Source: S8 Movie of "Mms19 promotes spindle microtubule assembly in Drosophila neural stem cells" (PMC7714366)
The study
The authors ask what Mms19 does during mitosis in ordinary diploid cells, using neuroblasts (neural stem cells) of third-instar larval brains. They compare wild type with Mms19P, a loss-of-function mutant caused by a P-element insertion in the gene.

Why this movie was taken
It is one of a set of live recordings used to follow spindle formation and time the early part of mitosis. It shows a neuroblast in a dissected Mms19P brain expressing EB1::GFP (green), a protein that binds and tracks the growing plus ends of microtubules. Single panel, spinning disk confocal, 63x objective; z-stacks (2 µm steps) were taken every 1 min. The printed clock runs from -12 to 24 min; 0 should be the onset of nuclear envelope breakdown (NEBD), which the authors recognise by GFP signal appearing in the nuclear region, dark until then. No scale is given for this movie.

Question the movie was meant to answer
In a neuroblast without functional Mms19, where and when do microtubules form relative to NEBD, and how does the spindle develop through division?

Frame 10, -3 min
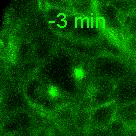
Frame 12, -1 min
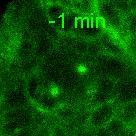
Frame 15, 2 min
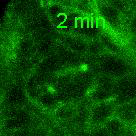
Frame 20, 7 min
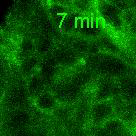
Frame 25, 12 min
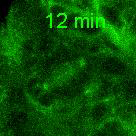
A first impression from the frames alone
A curved half-spindle grows from one centrosome toward the old nucleus before it connects to the other pole. Seen: a faint EB1 streak at 1 min is a clear bundle by 2 min. It runs from the upper centrosome toward the former nucleus and not toward the other pole. From 3 to 5 min it forms a smooth arc, convex away from the pole-to-pole line, then broadens and straightens by 6-7 min. The lower centrosome is still a visible focus at 2-6 min but shows no matching bundle in this plane. Known: chromatin, augmin and kinetochores can direct or amplify microtubule growth. Inference: the chromosomes or the remains of the envelope, and not the opposite aster, probably set the first growth direction, and later forces from the second pole straighten the bundle. This could be a geometric route to bent spindles in cells lacking Mms19. The curve could also be a bundle bearing load or one following leftover nuclear membrane.

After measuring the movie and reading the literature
Early spindle grows off-axis through the old nucleus
In this one mutant stem cell the first spindle fibres run from one pole into the place where the nucleus lay, off to one side of the line joining the two poles, and come onto that line over about six minutes; the authors already report the one-sided growth in this cell and a similar "kinked" spindle in a second cell.

Limits first. The cause cannot be tested in these movies: there is no chromosome or membrane label, no z-stack and one wild-type cell. The one further mutant cell I could check, S2, goes weakly against the nuclear-side rule.

The first reader saw something real in this cell. After nuclear envelope breakdown, EB1 marks one bundle from the upper centrosome that runs into the space the nucleus occupied and passes beside the lower centrosome. Its middle lies 6-9 pixels, roughly 1.2-1.7 micrometres, off the pole-to-pole line at 2-5 min, 4-6 pixels at 6-7 min, and on the line from about 9 min (scale from S5C Fig). Three details need correcting. The bundle is displaced and tilted more than curved; it already spans four-fifths of the pole distance at 2-3 min; and straightening ends nearer 9 min than 7. The 1 min streak is within noise. Convergence is mostly movement of the bundle, about 6 pixels against 2 for the pole line.

Before breakdown the nucleus lies 9-13 pixels to the same side, and the centrosomes subtend about 105 degrees at its centre just before breakdown. S3 does the same: nucleus 20-22 pixels off the line, bundle bowed 9-10 pixels to that side, then straight. The wild-type cell is symmetric in both respects. So 2 of 3 mutant cells fit a geometric account: microtubules fill or arise in a nuclear region that is not between the poles. S2 bows slightly toward the less dark side, though its nucleus had already filled. Two matches of side can be chance. That chromatin sets the direction, or that the second pole straightens the bundle, is inference. Envelope remnants and buckling fit less well. The lower centrosome fades and returns, so a lower bundle in another plane is not excluded.

The paper holds most of this. It reports that in this cell only one centrosome nucleates until 6 min and prints its frames in S5C Fig. For S3 it attributes a kinked, later straightened spindle to unfinished centrosome migration, and Fig 2E gives 5 of 25 mutant cells with mispositioned centrosomes. Its reply to reviewers also invokes chromatin-region microtubules. Figs 3-6 and S4 do not plot bundle direction. Elsewhere, incomplete pole separation later corrected is known, and curved neuroblast spindles occur in cp190 mutants and 2 of 11 controls.

Verdict: a confirmed observation and a partly supported interpretation. What is left as new is that the S8 cell shares S3's geometry, with its offset and timing measured. Interest is low.

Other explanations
(a) Microtubules made at chromatin and then joined to one pole: FOR, authors' reply places S3 microtubules over chromatin before centrosomal growth, and S3 frame 14 shows a diffuse patch over the nucleus; Fig 5 text reports chromatin-region fibres. AGAINST, the faint 1 min signal is nearer the upper pole (28 vs 13, within noise). 40% as a substantial contributor; compatible with the main account. Needs comet directions at seconds; not testable at 1 min.
(b) Bundle follows leftover envelope: FOR, envelope-guided assembly in fly spermatocytes. AGAINST, bundle at +6 to +9 px lies between the pole line and the nuclear centre at about +13, not on the far rim; the near rim is not excluded. 15%. Needs a membrane label.
(c) Tilt or focus: FOR, lower centrosome fades and returns. AGAINST, a straight spindle joined to both poles projects to a straight line, yet this one passes 8-9 px beside the lower pole; S3 bows with both poles bright. 10% as sole cause; likely enough to keep "one-sided" open. Needs the z-stack.
(d) Buckling under load: AGAINST, bow present at first appearance while poles move apart (37 to 43 px, 1-3 min). 5%.
(e) Ordinary variation in curved neuroblast spindles: FOR, 2 of 11 controls curved in another study. Cannot be excluded with one wild-type cell; 15%.

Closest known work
Nearest: PMC7714366 (source, opened): one-sided growth in this same cell, and the kink, its proposed cause (incomplete centrosome migration) and straightening in the S3 cell. Left as new: only that the S8 cell shares the S3 geometry, with offset and timing measured.
PMC3509025 (opened): incomplete pole separation at NEB, corrected later partly by kinetochore-fibre forces; mainly cultured cells, no one-sided off-axis bundle in the passages read.
PMC4674064 (opened): curved spindles in live neuroblasts, 5/8 cp190 mutants and 2/11 controls; attributed to force balance, not nuclear offset.
PMC317275 (passages opened): noncentrosomal microtubules near nuclear membranes in fly spermatocytes; asters there are away from the nucleus.
PMC4490568, PMC7262599 (not opened; abstracts): control of centrosome separation.

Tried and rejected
Curvature as the key feature (own sagitta only 1-2 px; displacement is the robust measure). Ridge values at -1, 0 and 1 min (lock onto surroundings; scatter up to 5.7 px). Dark-region centroid after NEBD (jumps to neighbouring cells). Threshold 48 for the S8 nucleus (mask leaves the nucleus; angle 85-117 deg). Drift, saturation, duplicate frames as causes: excluded. Movement of the pole line alone as the cause of convergence: about 2 of 8 px. S2 as a third supporting cell: tested by side darkness and came out weakly against.

